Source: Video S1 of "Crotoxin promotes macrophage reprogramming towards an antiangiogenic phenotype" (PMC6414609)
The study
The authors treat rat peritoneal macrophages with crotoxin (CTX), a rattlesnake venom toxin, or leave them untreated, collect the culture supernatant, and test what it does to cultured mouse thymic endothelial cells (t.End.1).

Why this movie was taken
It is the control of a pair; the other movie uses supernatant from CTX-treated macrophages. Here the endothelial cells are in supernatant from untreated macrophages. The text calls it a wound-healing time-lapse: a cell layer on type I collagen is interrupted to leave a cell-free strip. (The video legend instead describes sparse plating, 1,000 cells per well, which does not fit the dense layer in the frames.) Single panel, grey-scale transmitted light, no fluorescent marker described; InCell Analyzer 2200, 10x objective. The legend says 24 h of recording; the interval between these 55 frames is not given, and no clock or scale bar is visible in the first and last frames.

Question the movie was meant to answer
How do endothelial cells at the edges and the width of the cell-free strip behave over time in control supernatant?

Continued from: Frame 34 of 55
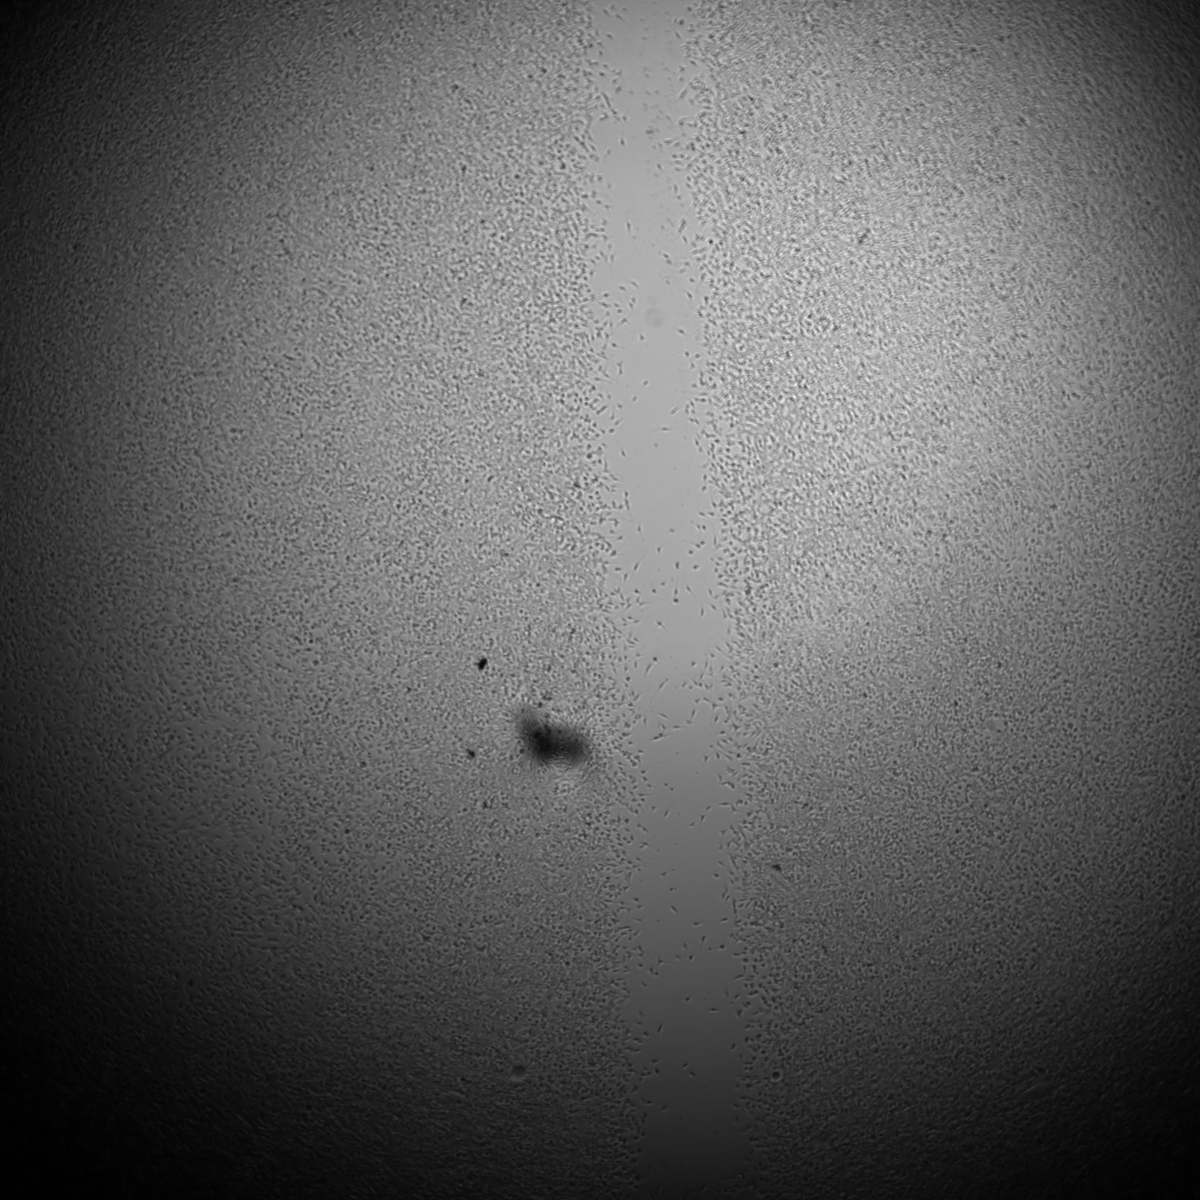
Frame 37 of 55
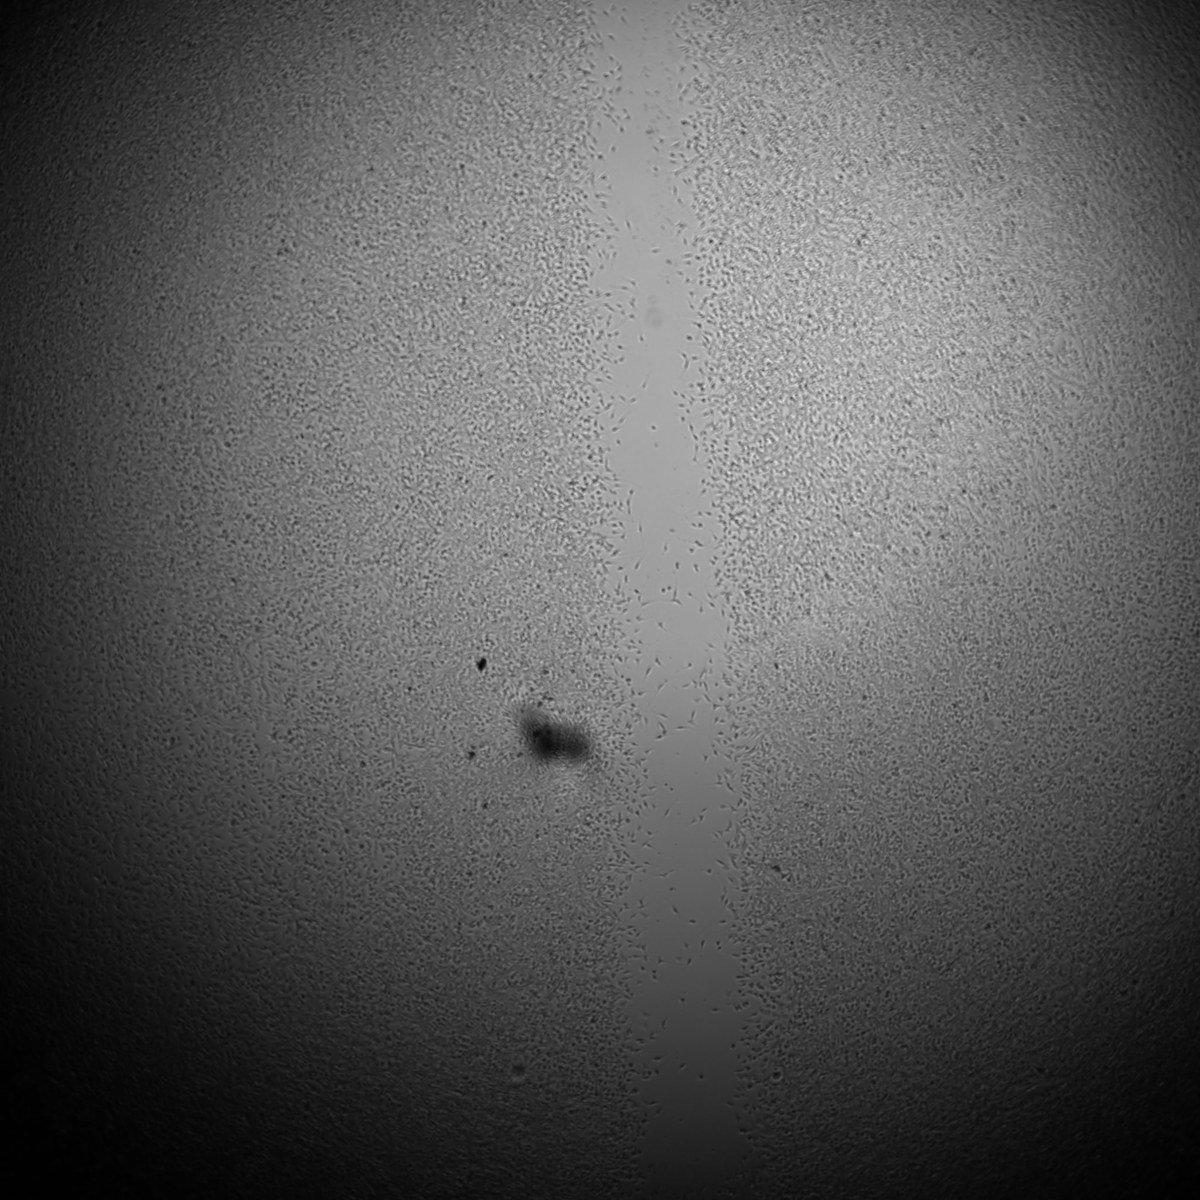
The endothelial cells in the strip are regaining spread shapes and reaching farther, and the layer behind them keeps gaining ground. Over about 80 min, if the 24 h are evenly divided, the strip loses about 7% of its remaining width, at or slightly above the earlier pace.

A dark, rounded cell at the foot of a slender spindle has changed most: it has flattened into a pale, pointed shape. Probably it rebuilt its collagen adhesions. At the same time a spindle cell near the margin has stretched a long, thin, arched process toward it, and the tip now appears to touch it. The arc is therefore most likely that margin cell's leading process, perhaps stabilised by the contact; it does not bridge the whole gap. The two compact bodies now close together beside them are the daughters of the earlier division, which had separated and have met again.

Farther along, a compact cell next to a spindle has become angular and separate from it after many hours of rounding without dividing, another sign of reversible rounding and loose contacts. The round pair remains inactive.

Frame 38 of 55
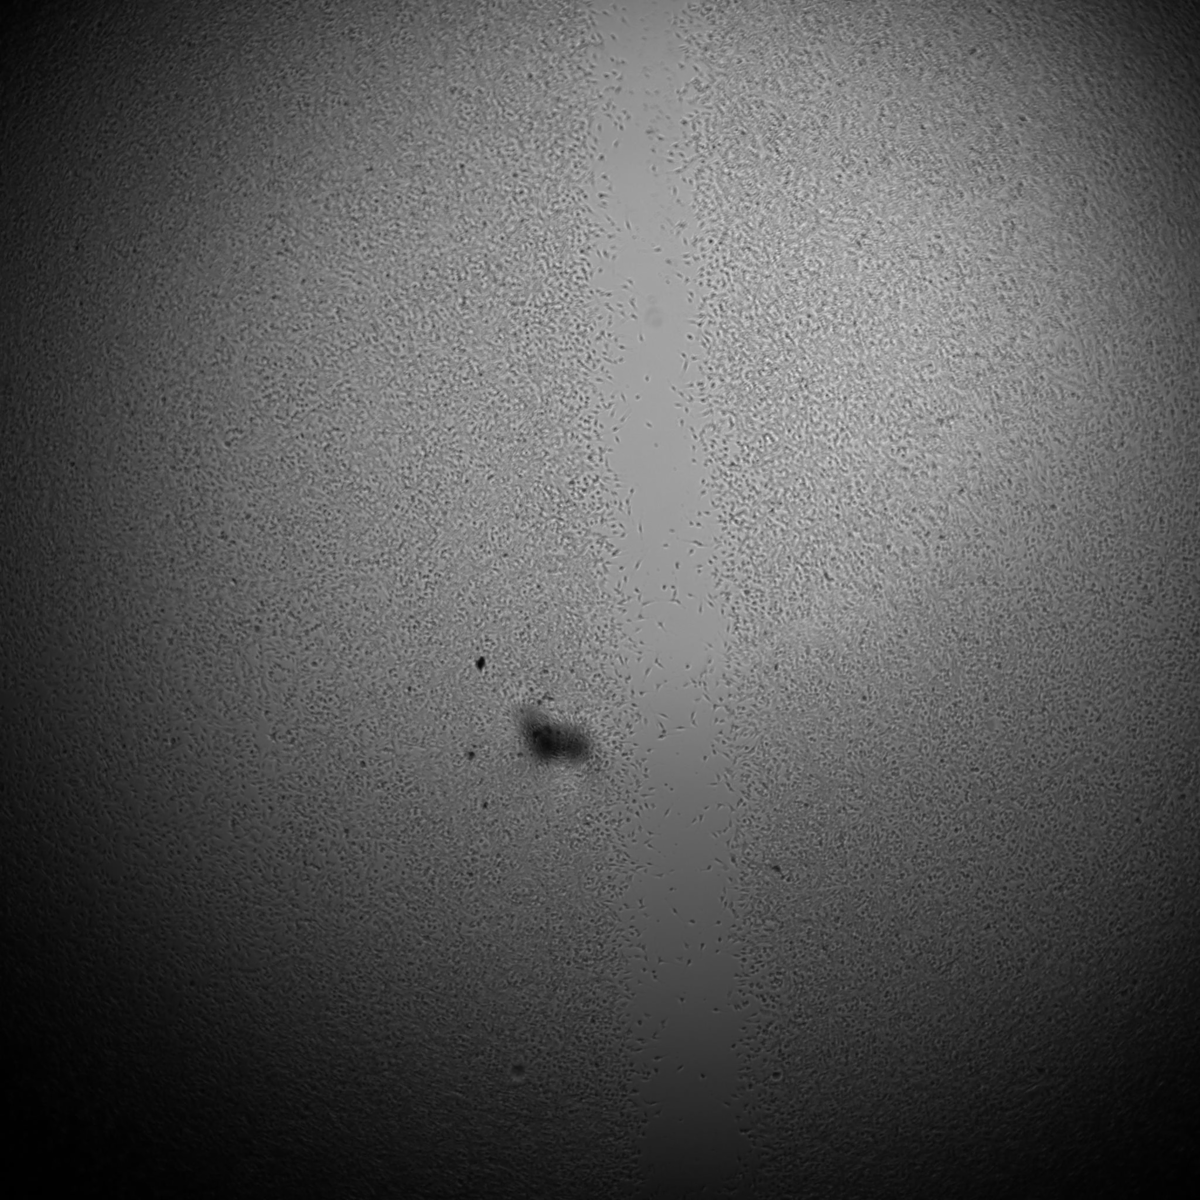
The endothelial cells keep rearranging their processes while the fronts creep on: over this single interval (about 27 min if the 24 h are evenly divided) the strip loses about 2% of its remaining width, too little to follow at any one point of the margin. The strip cells again change in different directions. Near the opposite margin, one cell now appears to hold a long, thin process out across the free collagen. In the close-up, a spindle near the margin looks paler and shorter, and an edge cell near the lower end has drawn in somewhat. Protrusion and retraction therefore largely offset each other, with only a small net gain, probably because few new adhesions last long enough to pull a cell body forward.

The thin arc persists between the margin cell and the flattened cell, so it is more than a momentary extension, though the body behind it has not yet moved. The two daughters beside it have moved apart, one now next to the slender spindle, so sister cells here do not stay joined. The round pair stays inactive.

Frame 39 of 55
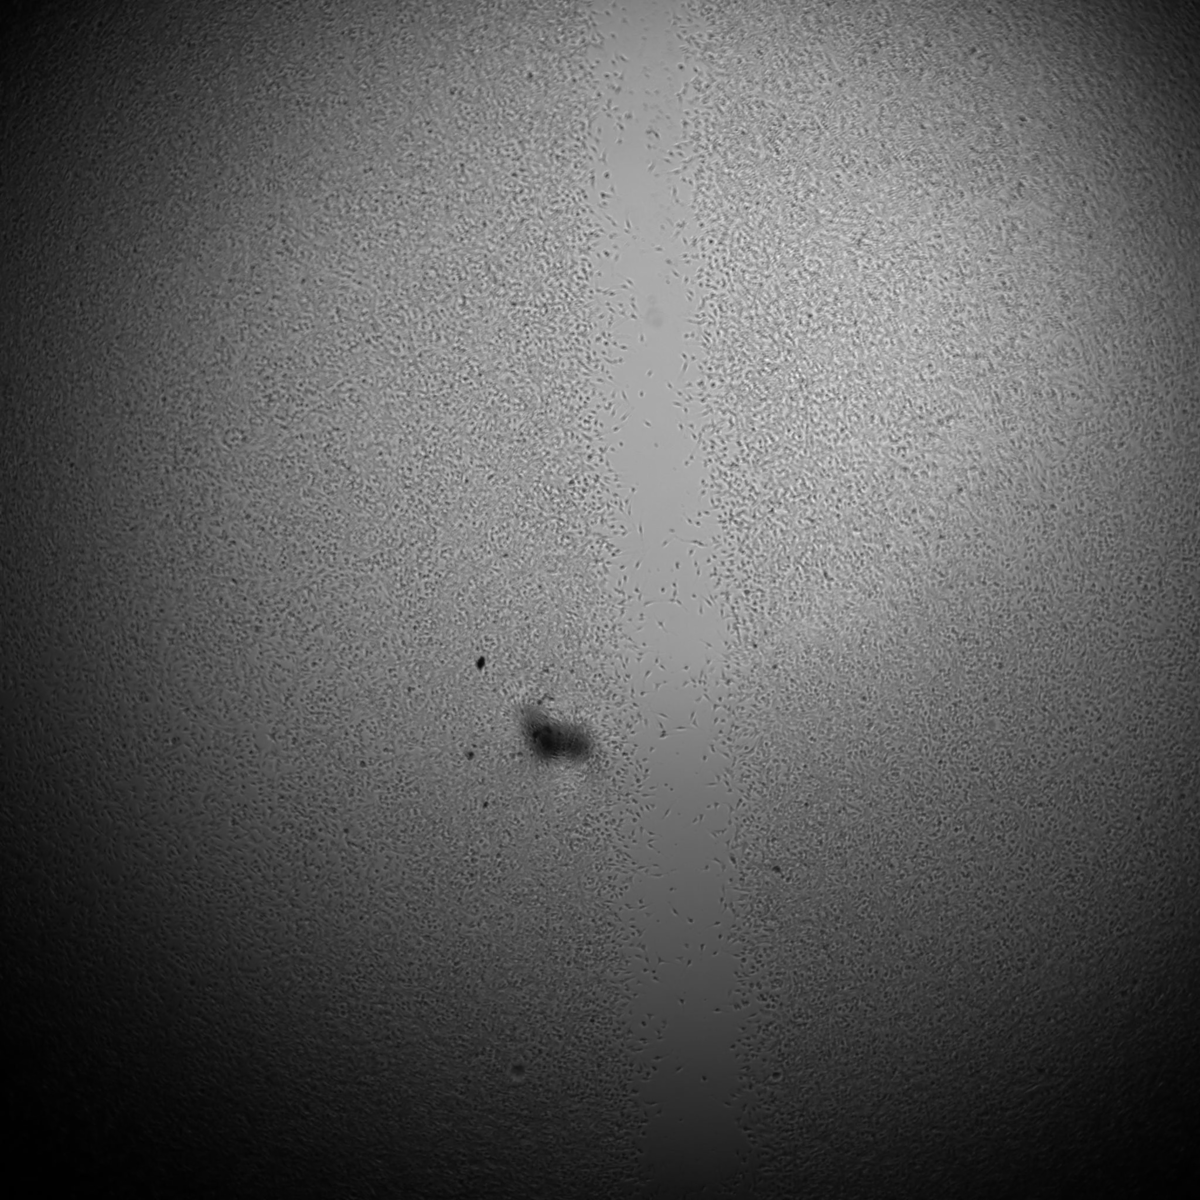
The endothelial cells keep exploring the collagen one by one, and over this single interval (about 27 min if the 24 h are evenly divided) the strip loses a further 2 to 3% of its remaining width. Pointed edge cells on both sides change length or angle with bare substrate still between them, so no cohesive front has formed.

What persists is informative. The thin arc keeps nearly the same line, but the margin cell that made it has begun to shift along it, by roughly half a body width. The cell near the opposite margin still holds its long process across free collagen, with little movement of its body. Some extensions therefore outlast an interval, probably stabilised by adhesion at their tips, and a body may start to follow only after a long delay. For these cells, the limit may lie in weak traction or slow rear release as much as in early retraction, which the last note emphasised.

The two daughters by the arc have separated slightly more, one now lying against the slender spindle, so they behave as independent neighbours. The round pair remains inactive.

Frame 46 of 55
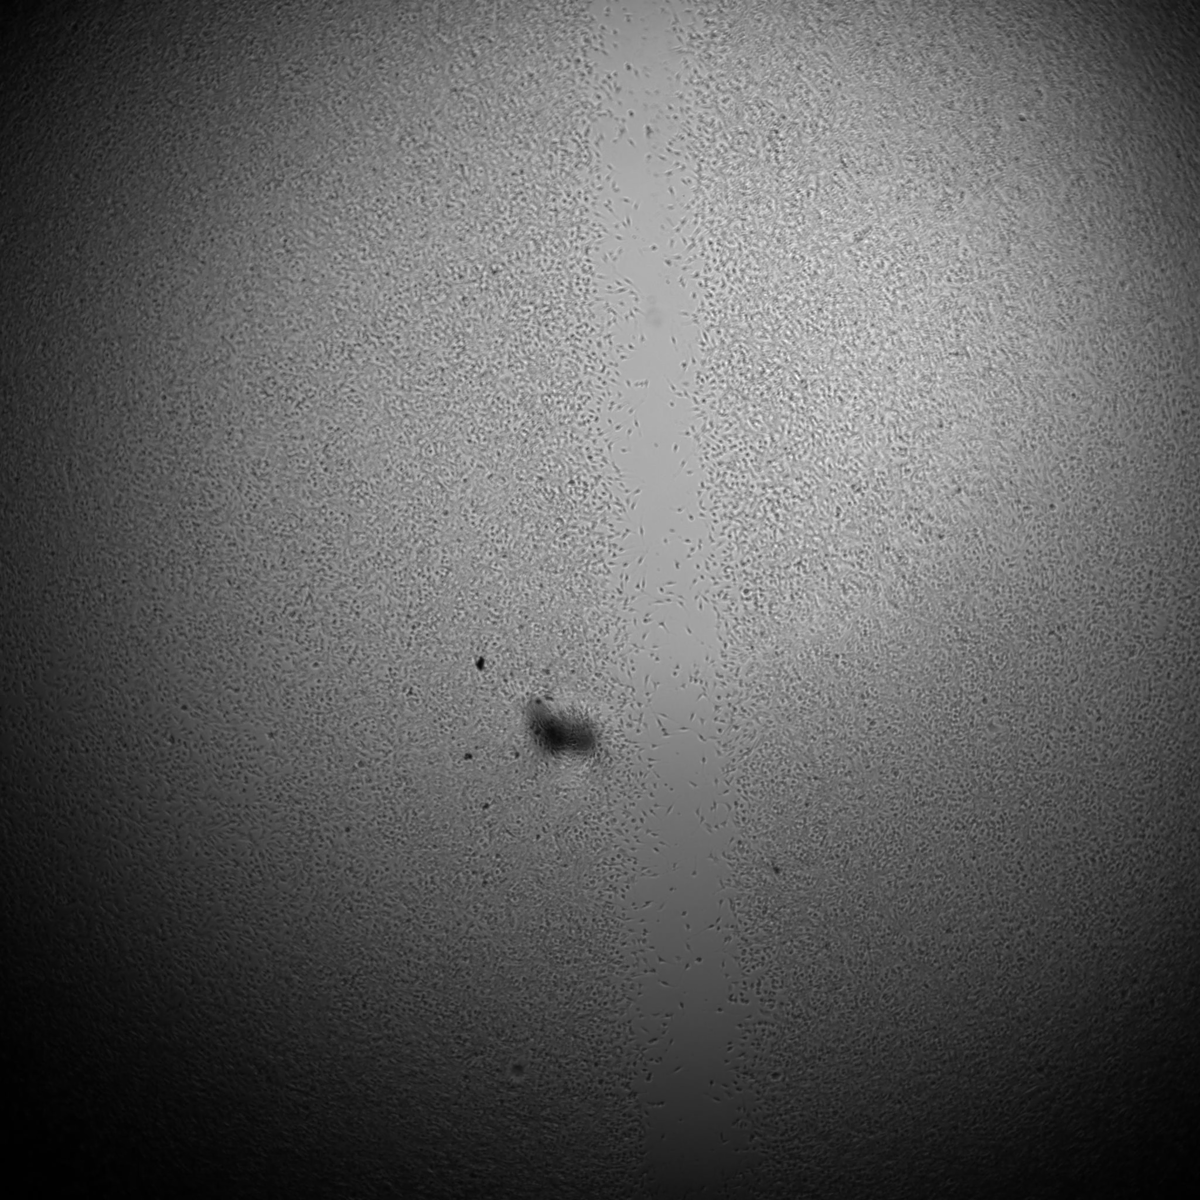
The endothelial cells continue their slow, scattered invasion without closing the strip. Over about 3.1 h, if the 24 h are evenly divided, bare collagen across the strip shrinks by about 13%, while the dense edges gain less than a cell length each, so much of the loss comes from more separate, pointed cells occupying the border. More time has not produced a cohesive sheet.

The thin arc in the strip has been used: the margin cell's body has advanced along it by about three body widths, and the span is now a short chain of spindles nearly end to end. A long protrusion here did eventually guide migration. Above this chain, the slender spindle rounded up and then became two small bodies, another division, so new cells also fill the strip. Elsewhere, a close pair of compact bodies formed when a spindle crawled up to a rounded cell; this is contact, not division. The star-shaped cell keeps several processes but has hardly moved, consistent with opposing tractions.

The large clump has moved slightly farther toward the strip, while smaller neighbours have barely moved, so there is still no evidence of coherent layer flow.

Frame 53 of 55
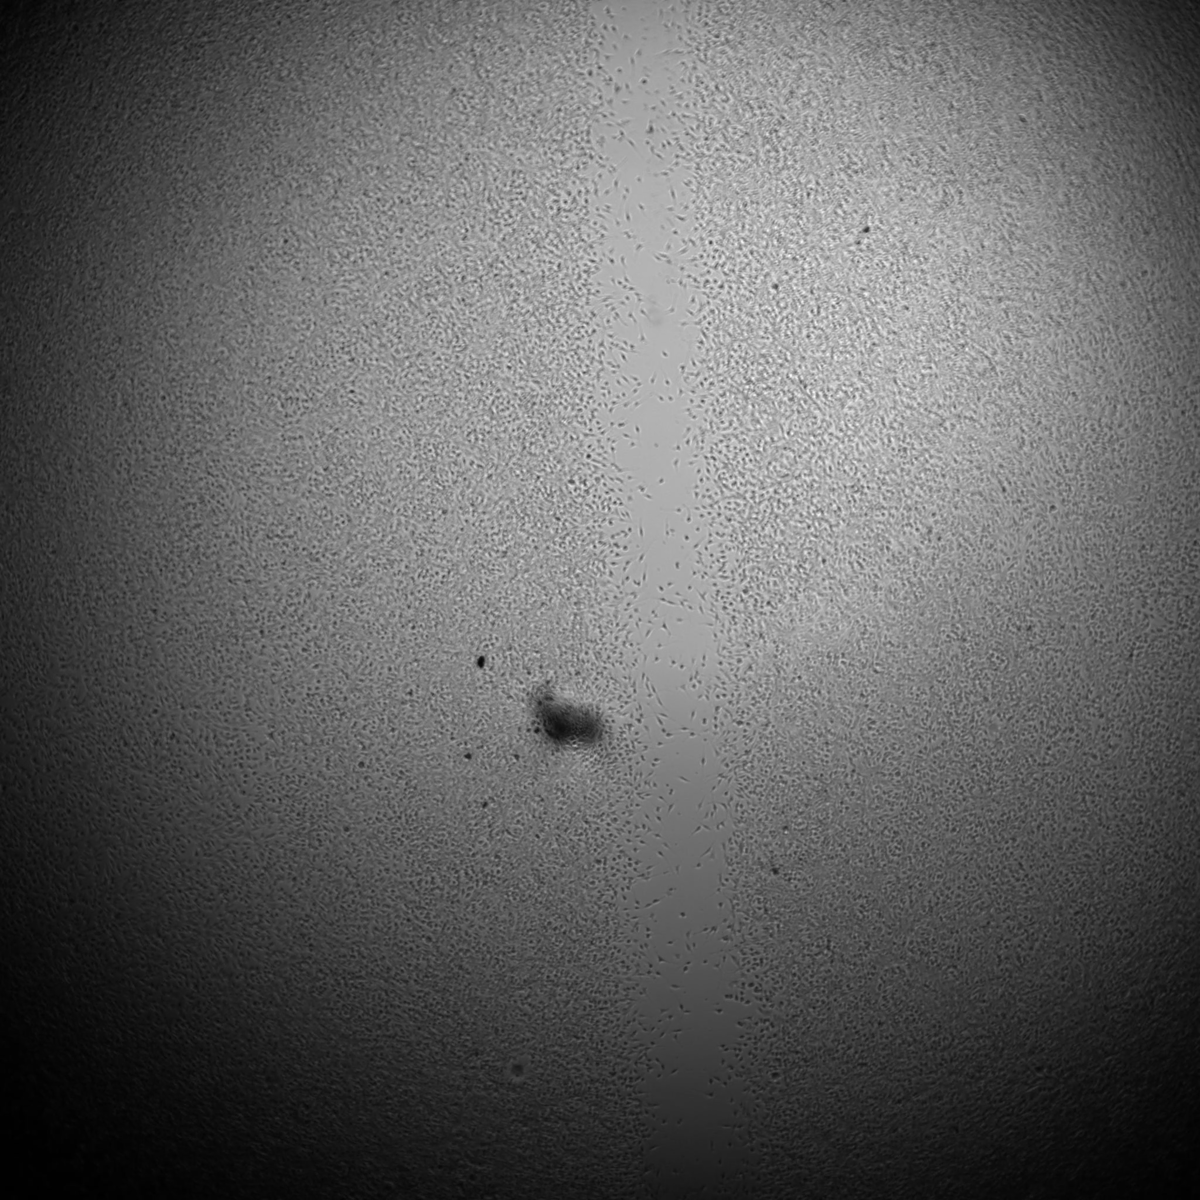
The endothelial cells are still dispersing into the strip one at a time, and at about 23 h, if the 24 h are evenly divided, it remains open along its length. Over these roughly 3.1 h bare collagen shrinks by about 14% of what was left, with no late burst; in absolute terms the pace is slightly below that of the middle of the recording. Pointed cells keep bare collagen between them, so neither time nor the crowd behind has produced a cohesive sheet.

Several spindles ahead of the margin now lie along the strip or obliquely, some nearly end to end. They may touch and align, but this heading does little for closure. The star-shaped cell has become more compact and pointed with little travel, probably as one protrusion outlasted its rivals. The close pair of compact bodies has turned about each other and drawn apart again, as independent cells do after a passing contact.

The large clump has moved obliquely, toward and along the strip, while its smaller neighbours barely shift, so its movement still cannot be read as layer flow.

